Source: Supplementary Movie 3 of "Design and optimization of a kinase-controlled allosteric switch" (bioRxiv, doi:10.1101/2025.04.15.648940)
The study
The authors engineer protein domains intended to change shape when phosphorylated by a chosen kinase, insert them into target proteins, and test them in cultured cells. Here an ERK-directed switch (version v3) is inserted into a nanobody against F-actin.

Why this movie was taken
It tests a variant whose ERK phosphorylation site is mutated from threonine to alanine (PRAP instead of PRTP), so it cannot be phosphorylated there. No MEK inhibitor is present. HEK293T cells were serum-starved overnight; serum (FBS) was added about 2.5 min after imaging began, and "+ serum" is printed in later frames. Left panel: the nanobody, tagged with TagRFP, showing where it is in the cell. Right panel: same field, ErkKTR-iRFP, an ERK activity reporter that is designed to leave the nucleus when ERK is active. Both are greyscale. Spinning-disk confocal, 60x oil objective, one frame every 30 s; clock 00:00 to 24:30 min. The scale bar length is not stated for the movie (20 µm in the related figure).

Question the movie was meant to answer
Does the distribution of the mutant nanobody, or of the ERK reporter, change after serum is added, and if so when and where?

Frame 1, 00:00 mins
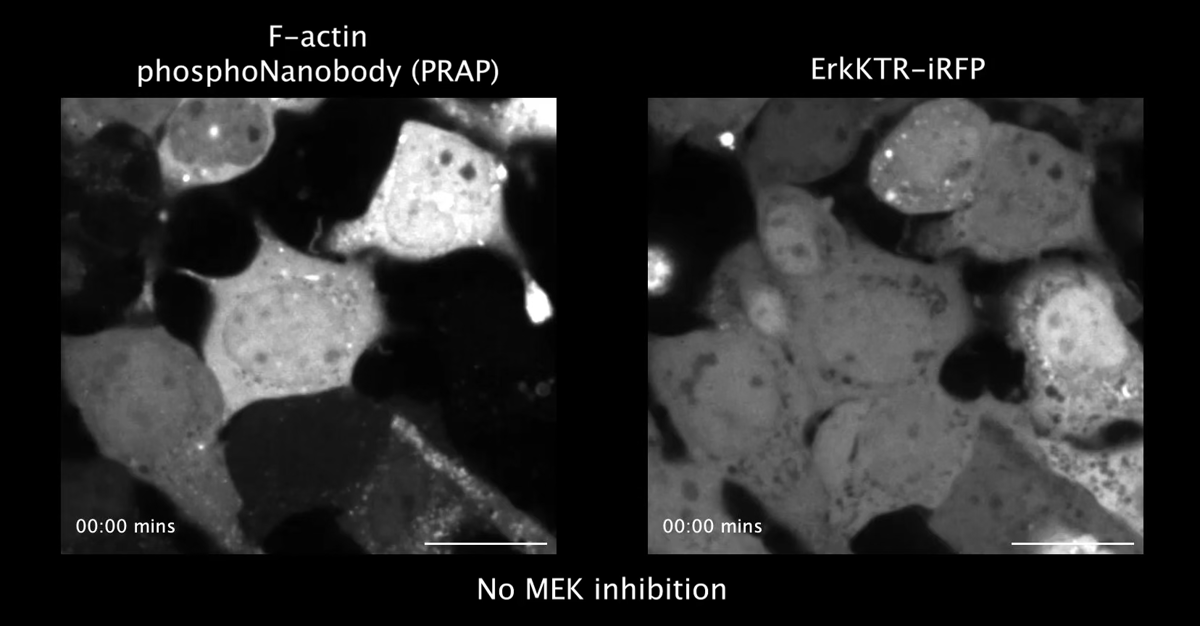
These HEK293T cells carry two ERK-linked proteins, at levels that differ widely from cell to cell. Serum growth factors normally activate ERK through Ras, Raf and MEK. Active ERK phosphorylates ErkKTR, which favours its export, so the reporter shifts from nucleus to cytoplasm within minutes. The nanobody should gather on the actin cortex and filaments when it can bind F-actin, and spread through the cell when it cannot. Its switch is meant to couple that choice to ERK, but the alanine in PRAP removes the phosphate acceptor. Serum therefore tests whether any relocation needs that site: ErkKTR should respond while the nanobody stays put.

Before serum, the nanobody appears mostly unbound. In the central cell and its bright neighbour it fills cytoplasm and nucleus almost equally, sparing probable nucleoli, with no continuous cortical rim. It does concentrate in places: bright edge spots, the swollen tip of one process and a band along a thin process at the lower right. ErkKTR is not raised at that tip or in the band, so thicker cytoplasm alone does not explain them; local actin binding or aggregates could. ErkKTR is mildly nuclear in the central cell, about 1.2 times its cytoplasm, even in the cell below it and strongly nuclear in the bright cell to its right. That fits low ERK activity after starvation, with some variation in basal level, so each cell is best compared with its own starting state.

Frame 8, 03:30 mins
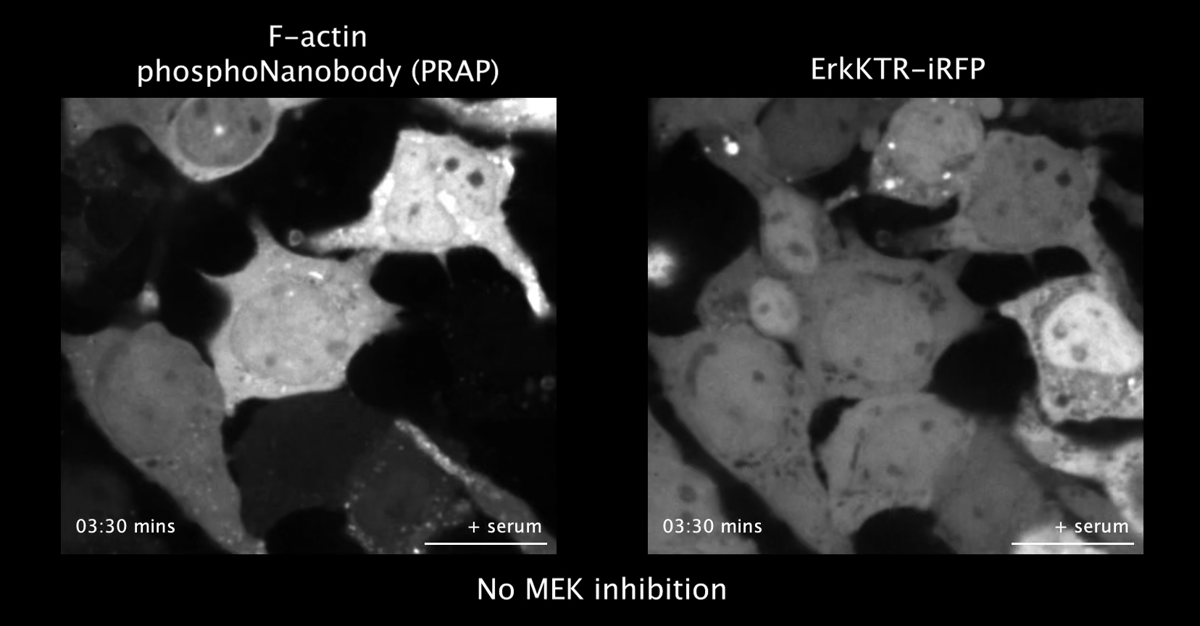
Serum has made the cells pull in before either ERK-linked protein has clearly relocated. Until serum arrived at 02:30, most outlines held fairly steady, although the gap beside the ErkKTR-bright cell was already opening a little. At 03:00 edges begin to move, and by 03:30 the bright upper cell has drawn in its margins, leaving concave edges, thin points and a thicker process on its right. The central cell's right edge is pulled into spikes, and the gap to the ErkKTR-bright cell has widened further. Serum lipids such as LPA are known to activate RhoA and ROCK within a minute, driving myosin contraction; that is probably the cause here, although disturbance from adding medium could contribute.

The mutant nanobody still fills nucleus and cytoplasm alike, without a new continuous cortical rim, even as the actin cortex presumably contracts. ErkKTR remains strongly nuclear in its brightest cell and mildly nuclear in the central one. One minute is early for net export, and nuclei look sharper partly because cell height or focus has changed.

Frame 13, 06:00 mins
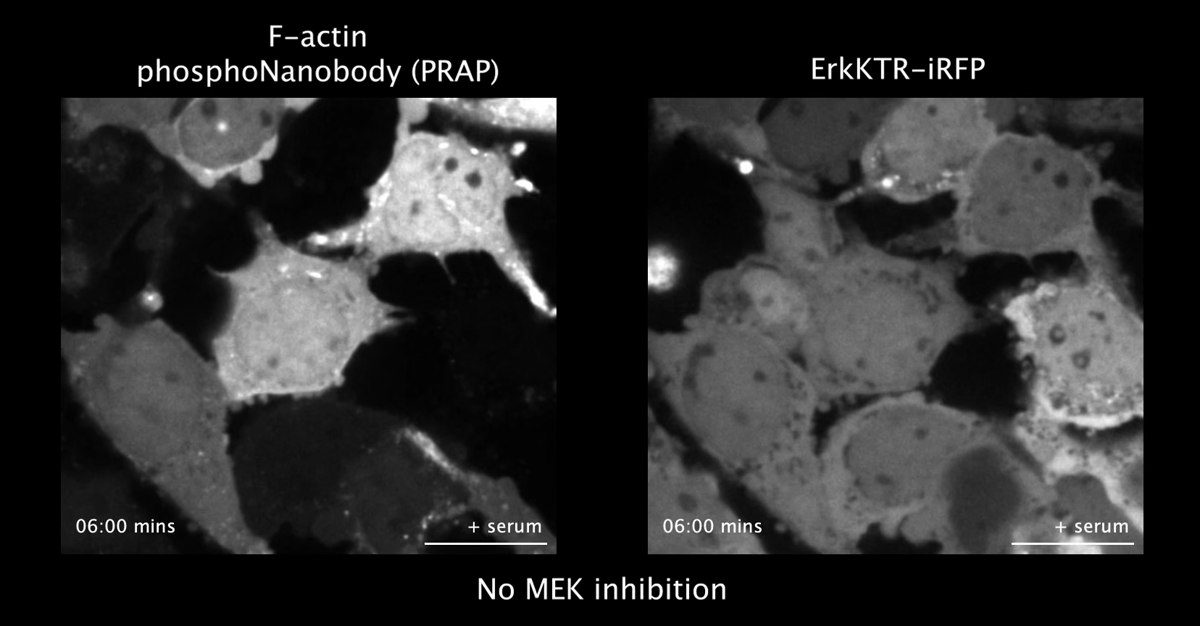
ERK has now switched on in many of these cells, and ErkKTR is leaving their nuclei. The lower-right cell leads: its nucleus dims from about 05:00 and holds only about half its cytoplasm's signal by 06:00. In the brightest ErkKTR cell the nucleus stays bright until about 04:30, begins to dim at 05:00 and falls steeply by 06:00, while its peripheral cytoplasm brightens. The lower-left cell and the cell directly below the central one go from even or mildly nuclear to nuclei darker than their cytoplasm. This loss, 2.5 to 3.5 min after serum, fits the time needed for Ras-Raf-MEK signalling plus nuclear export. The central cell barely shifts, so timing or strength varies between cells.

The mutant nanobody does not follow. In the upper cell it still fills the nucleus as ErkKTR becomes lower there, so active ERK alone does not relocate it. Bright patches along that cell's retracting left process exceed what ErkKTR shows in the same place, so they look like bound actin or aggregates more than thickened cytoplasm.

Rounded blebs also multiply along many margins, probably because RhoA-driven cortical tension raises internal pressure and pushes membrane off the cortex.

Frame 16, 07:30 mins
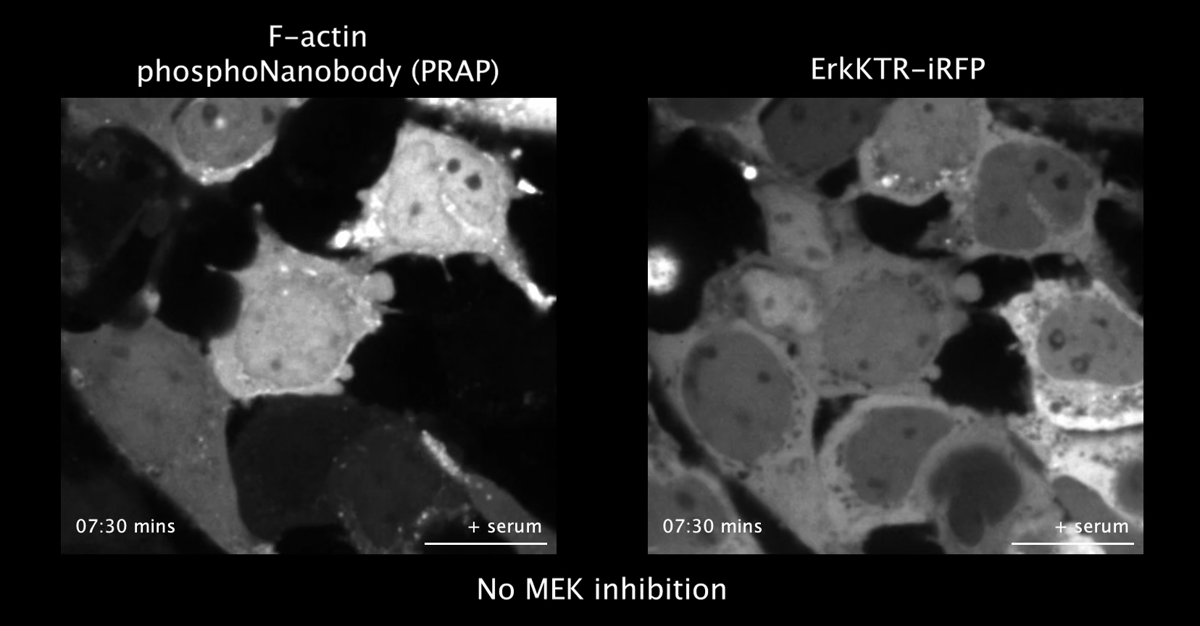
ERK output is now strong across most of the field, and export has turned near-even ErkKTR into clear nuclear exclusion. The brightest ErkKTR cell, the lower-left cell, both cells below the central one and the upper cell all have nuclei distinctly darker than their cytoplasm. The change progresses through 07:00, about 4.5 min after serum, and is smaller in the final 30 s. The central cell's nucleus has only fallen from mildly bright to level with its cytoplasm, and its small left neighbour still keeps ErkKTR nuclear, so the response remains uneven, perhaps because their pathway activity or reporter load differs. In the upper cell, excluded reporter now lines a cleft running into the nucleus, and the bright nanobody streak lies in that cleft, so it is cytoplasm between nuclear lobes.

The mutant nanobody remains in nucleus and cytoplasm in the upper cell despite this export, as expected if the switch needs the missing phosphosite. That cell's left process has collapsed into a clump rich in nanobody but poor in ErkKTR, which suits gathered actin or aggregates better than thickened cytoplasm.

The central cell pushes out a large bleb between 07:00 and 07:30. Both proteins fill it, consistent with a soluble nanobody pool, while earlier blebs on the upper-left cell have disappeared.

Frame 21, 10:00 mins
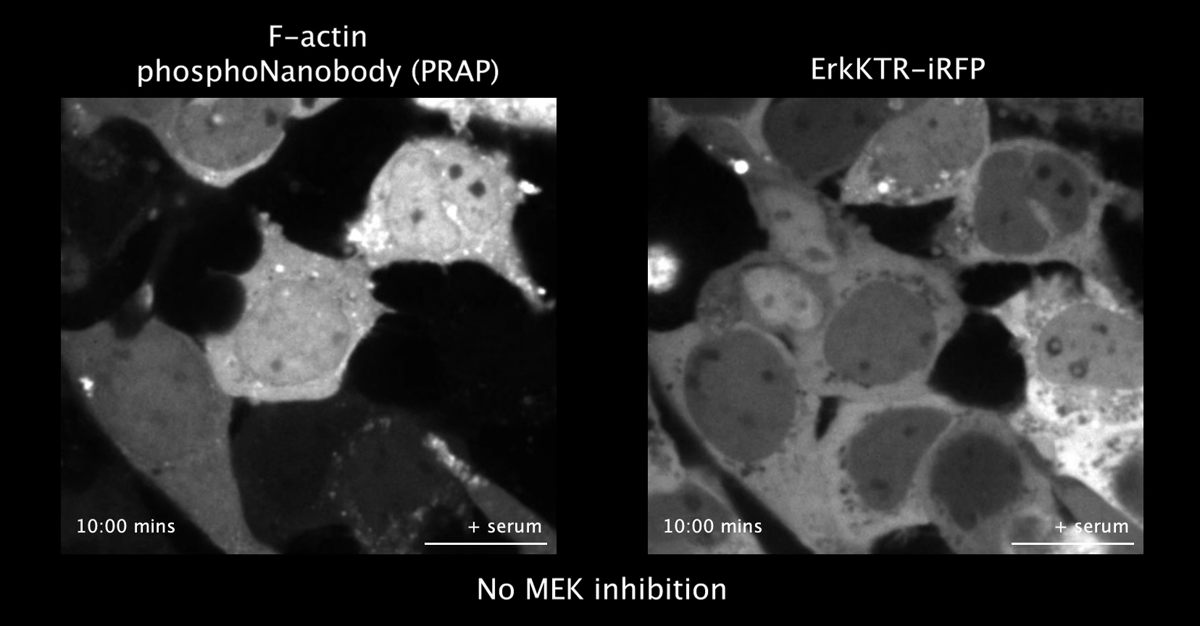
The central cell has now joined the ERK response, more slowly than its neighbours. Its ErkKTR nucleus, level with the cytoplasm at 07:30, becomes darker through 08:30 to 09:00 and is clearly darker at 10:00, 7.5 min after serum. Its small left neighbour still holds ErkKTR in the nucleus, so ERK output remains uneven. The brightest ErkKTR cell's nucleus is dimmest at about 08:00 and regains some signal from about 09:00 while staying below its cytoplasm; ERK activity may be easing there, though a change in cell height or focus could contribute.

The central cell is the cleanest test so far, because the mutant nanobody still fills its nucleus and cytoplasm almost equally after ErkKTR has left, with no new continuous cortical rim.

That cell also withdraws its large bleb between 08:00 and 09:00, and its lower right edge becomes smoother. The cortex has probably reassembled under the bleb membrane and pulled it back with myosin, the usual account of bleb retraction over 1–2 min (PMC4632591). A bright nanobody spot is left at the bleb's base, and small ones line the lower right margin from about 08:00 to 09:30; ErkKTR shows no matching spots, so brief residual binding to contracted actin is possible, as are aggregates.

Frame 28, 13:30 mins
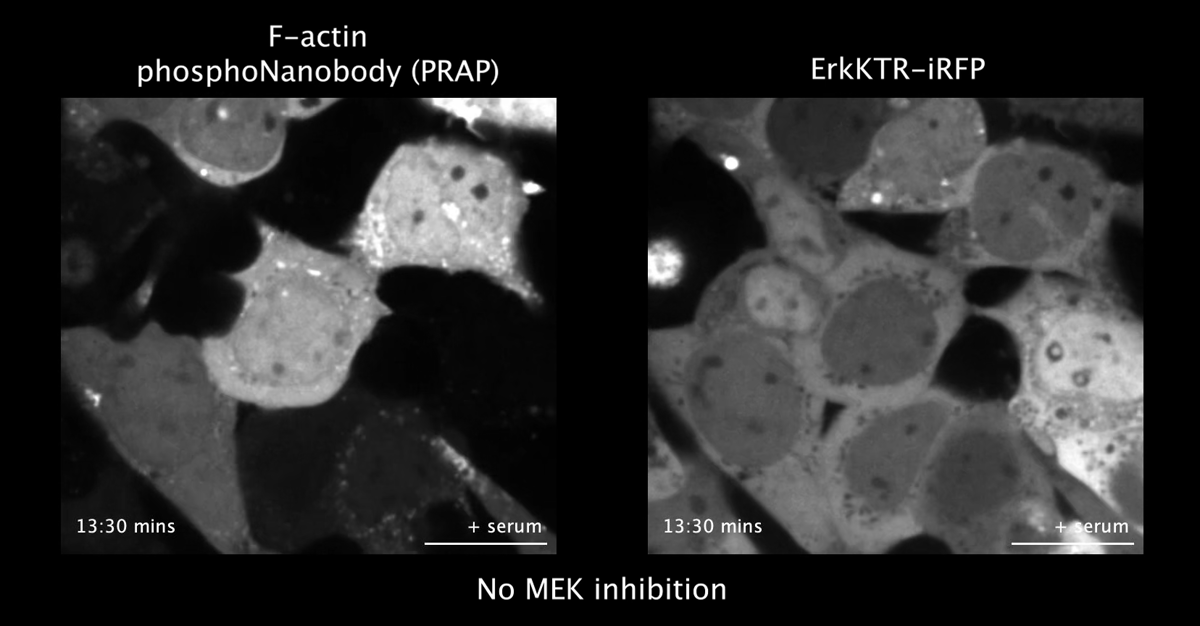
ERK output is now diverging between cells. The brightest ErkKTR cell is taking its reporter back into the nucleus: its nucleus approaches the surrounding cytoplasm by about 12:00 and is brighter than most of it by 13:30. This progressive reversal strengthens the earlier hint of easing ERK activity. Feedback on Raf or SOS and phosphatases probably let ErkKTR be dephosphorylated and re-imported, although focus or cell-height changes may exaggerate it. Nuclear exclusion also softens in the lower-left, lower and upper cells, but is at its deepest in the central cell, which responded more slowly.

The mutant nanobody follows neither the sustained nor the declining response. It still fills nucleus and cytoplasm in the central and upper cells, without a continuous cortical rim.

Contraction is easing locally. The central cell loses most of its edge spikes and its lower margin broadens, while the upper cell's left clump loosens into granules. These remain bright in nanobody and dim in ErkKTR, which points to aggregates or vesicles, or dispersing actin, not simply gathered cytoplasm.

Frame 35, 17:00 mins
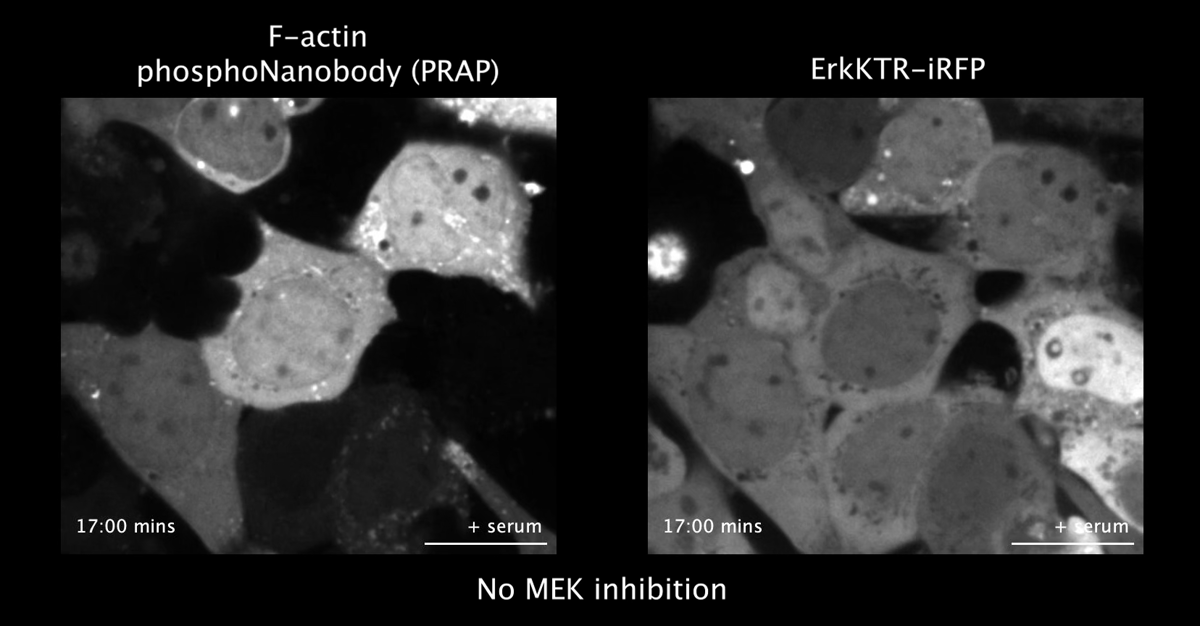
ERK output keeps falling in most cells. The brightest ErkKTR cell shows it best: its nucleus pulls steadily ahead of its dimming cytoplasm and is strongly nuclear by 17:00, as it was before serum. Reporter loss on one side with gain on the other favours dephosphorylation and re-import over a simple focus change. The upper cell drifts back to near-even and the lower-left and lower cells to mild exclusion, with nuclei about 0.85 of their cytoplasm, still below where they began. The central cell, which responded slowly, has only begun to recover, at just under 0.8.

The mutant nanobody ignores this decline too, filling nucleus and cytoplasm in the central and upper cells with no new continuous cortical rim.

The surface has shifted toward ruffling. Thin, changing folds rise from the lower margin of the gap beside the brightest cell from about 15:00–16:00, probably Rac-driven protrusions. A round vacuole excluding both proteins appears in the upper cell's left side around 14:30 and persists; it could be a macropinosome, which growth factors commonly induce, but its uptake is not seen. Bright nanobody strands within that cell's nuclear cleft could be local actin or aggregates.

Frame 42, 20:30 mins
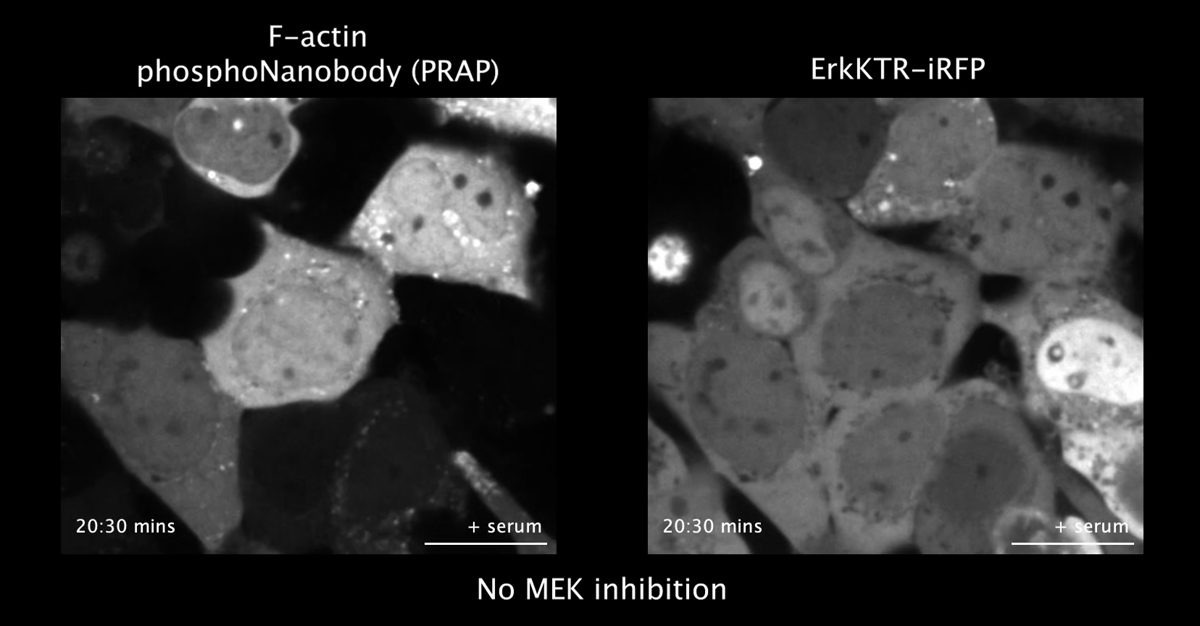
ERK output is settling at different levels in different cells. The brightest ErkKTR cell has finished most of its re-import and its nucleus stays strongly bright, suggesting phosphatases now outweigh ERK there. The upper cell stays near-even, and the central and lower cells still exclude ErkKTR mildly at 18 min after serum. The lower-left cell turns back: from about 18:30 its nucleus dims slightly while its cytoplasm brightens, perhaps a small second rise in ERK activity. The central cell's small left neighbour keeps the reporter nuclear. Serum is still present, so the overall decline probably reflects cell-intrinsic feedback.

The mutant nanobody remains spread through nucleus and cytoplasm in the central and upper cells, with no continuous cortical rim.

In the upper cell, the bright nanobody strands in the nuclear cleft break up into a row of rounded granules by 20:30. That weakens my earlier suggestion of local actin and favours aggregates or protein in vesicles, perhaps lysosomes. Its left clump keeps loosening and its lower margin smooths, as expected if contraction is still relaxing. The vacuole persists, and the gap between the central and brightest ErkKTR cells narrows, probably through renewed spreading.

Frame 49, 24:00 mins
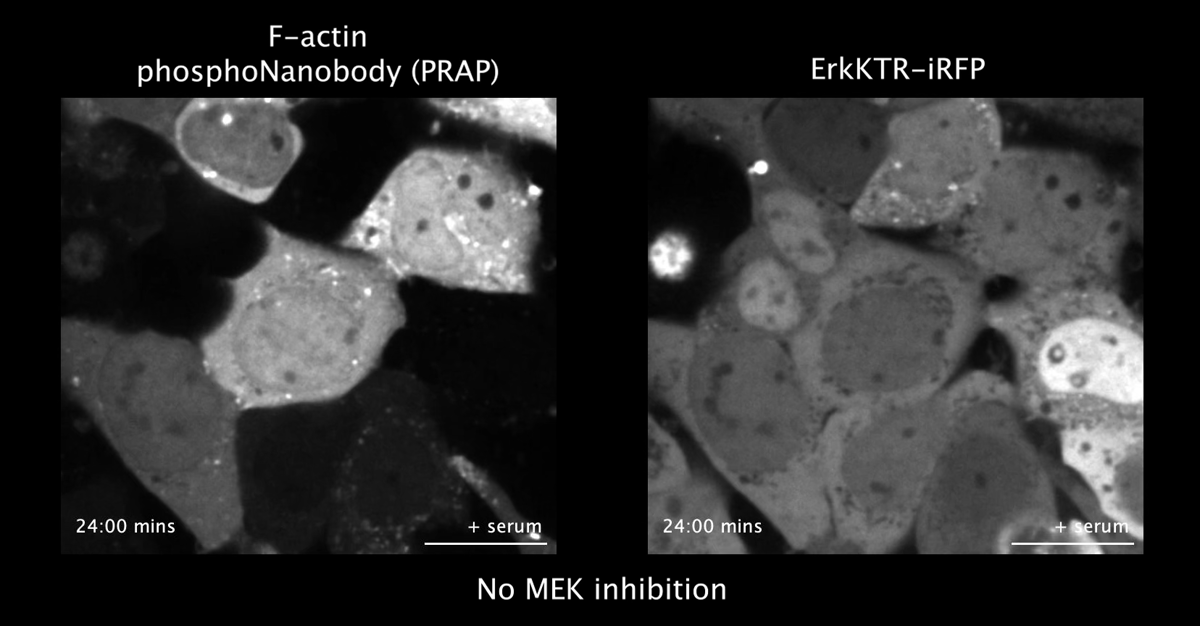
ERK output has settled into an uneven plateau. The brightest ErkKTR cell keeps its reporter strongly nuclear and the upper cell stays near-even. The lower-left cell excludes it again, with its nucleus at about three quarters of its cytoplasm, while the central and lower cells hold milder exclusion, about 0.85, 21.5 min after serum. Pathway shut-off therefore differs between neighbours sharing the same serum, probably through differences in feedback, phosphatase activity or reporter load.

The mutant nanobody still fills nucleus and cytoplasm in the central and upper cells, with no continuous cortical rim. Across ERK's rise, decline and persistence, its distribution there never followed ErkKTR. That fits a switch needing the missing phosphosite. The paper's companion movie of the intact PRTP version, filmed the same way, shows the missing response: after serum its nanobody forms bright cortical rims.

The mutant's bright granules do rearrange: the row in the upper cell's nuclear cleft becomes an elongated streak again from about 22:30, and the central cell's puncta shift between frames. These mobile, reversible shapes suit vesicles or clustered aggregates better than stable filaments, though their identity remains unproven. The upper cell's vacuole persists.

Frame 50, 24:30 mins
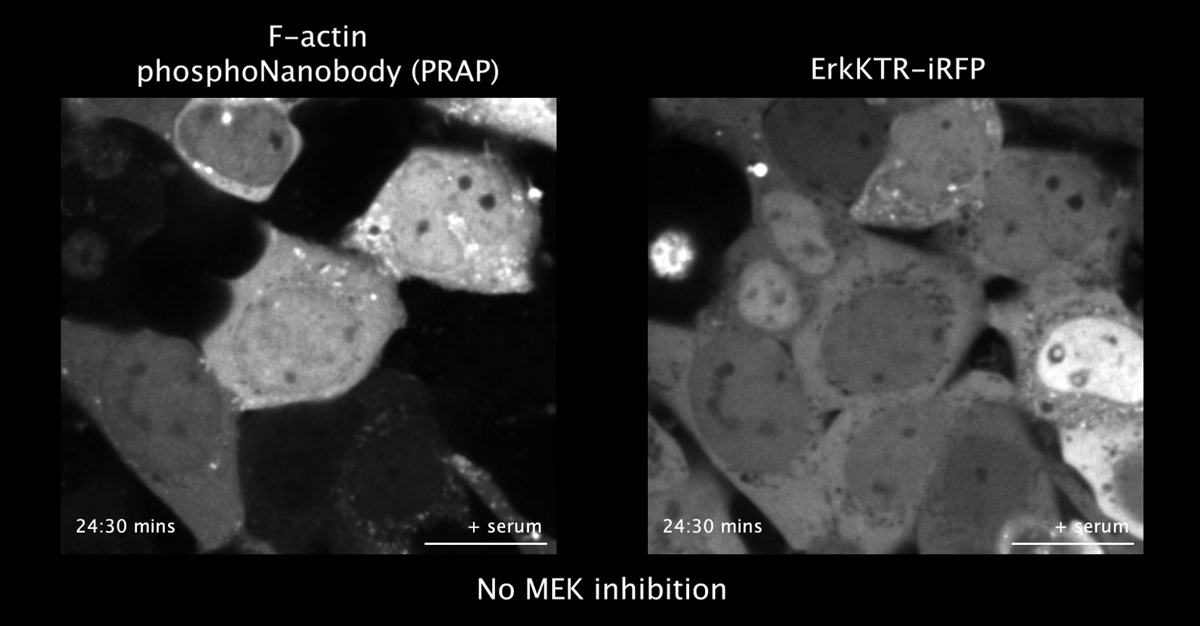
ERK output does not visibly change in this last half minute, so the movie ends on its uneven plateau 22 min after serum. ErkKTR remains strongly nuclear in the brightest cell, near-even in the upper cell, and partly excluded from the nuclei of the central, lower-left and lower cells.

The mutant nanobody also keeps its diffuse pool in the nucleus and cytoplasm of the central and upper cells, with no continuous cortical rim. The upper-left cell holds more of it in a crescent of cytoplasm than in its nucleus, but that band is too broad to read simply as cortical actin. In the very dim lower cell the nucleus is also darker than the cytoplasm, though light from brighter neighbours makes that contrast uncertain.

Only the bright nanobody bodies rearrange. In the central cell, spots near the lower and right nuclear margin vanish while short clusters appear or brighten above the nucleus. Such turnover within 30 s suits vesicles or aggregates moving through the focal plane, although short-lived actin patches remain possible. The upper cell's vacuole persists.

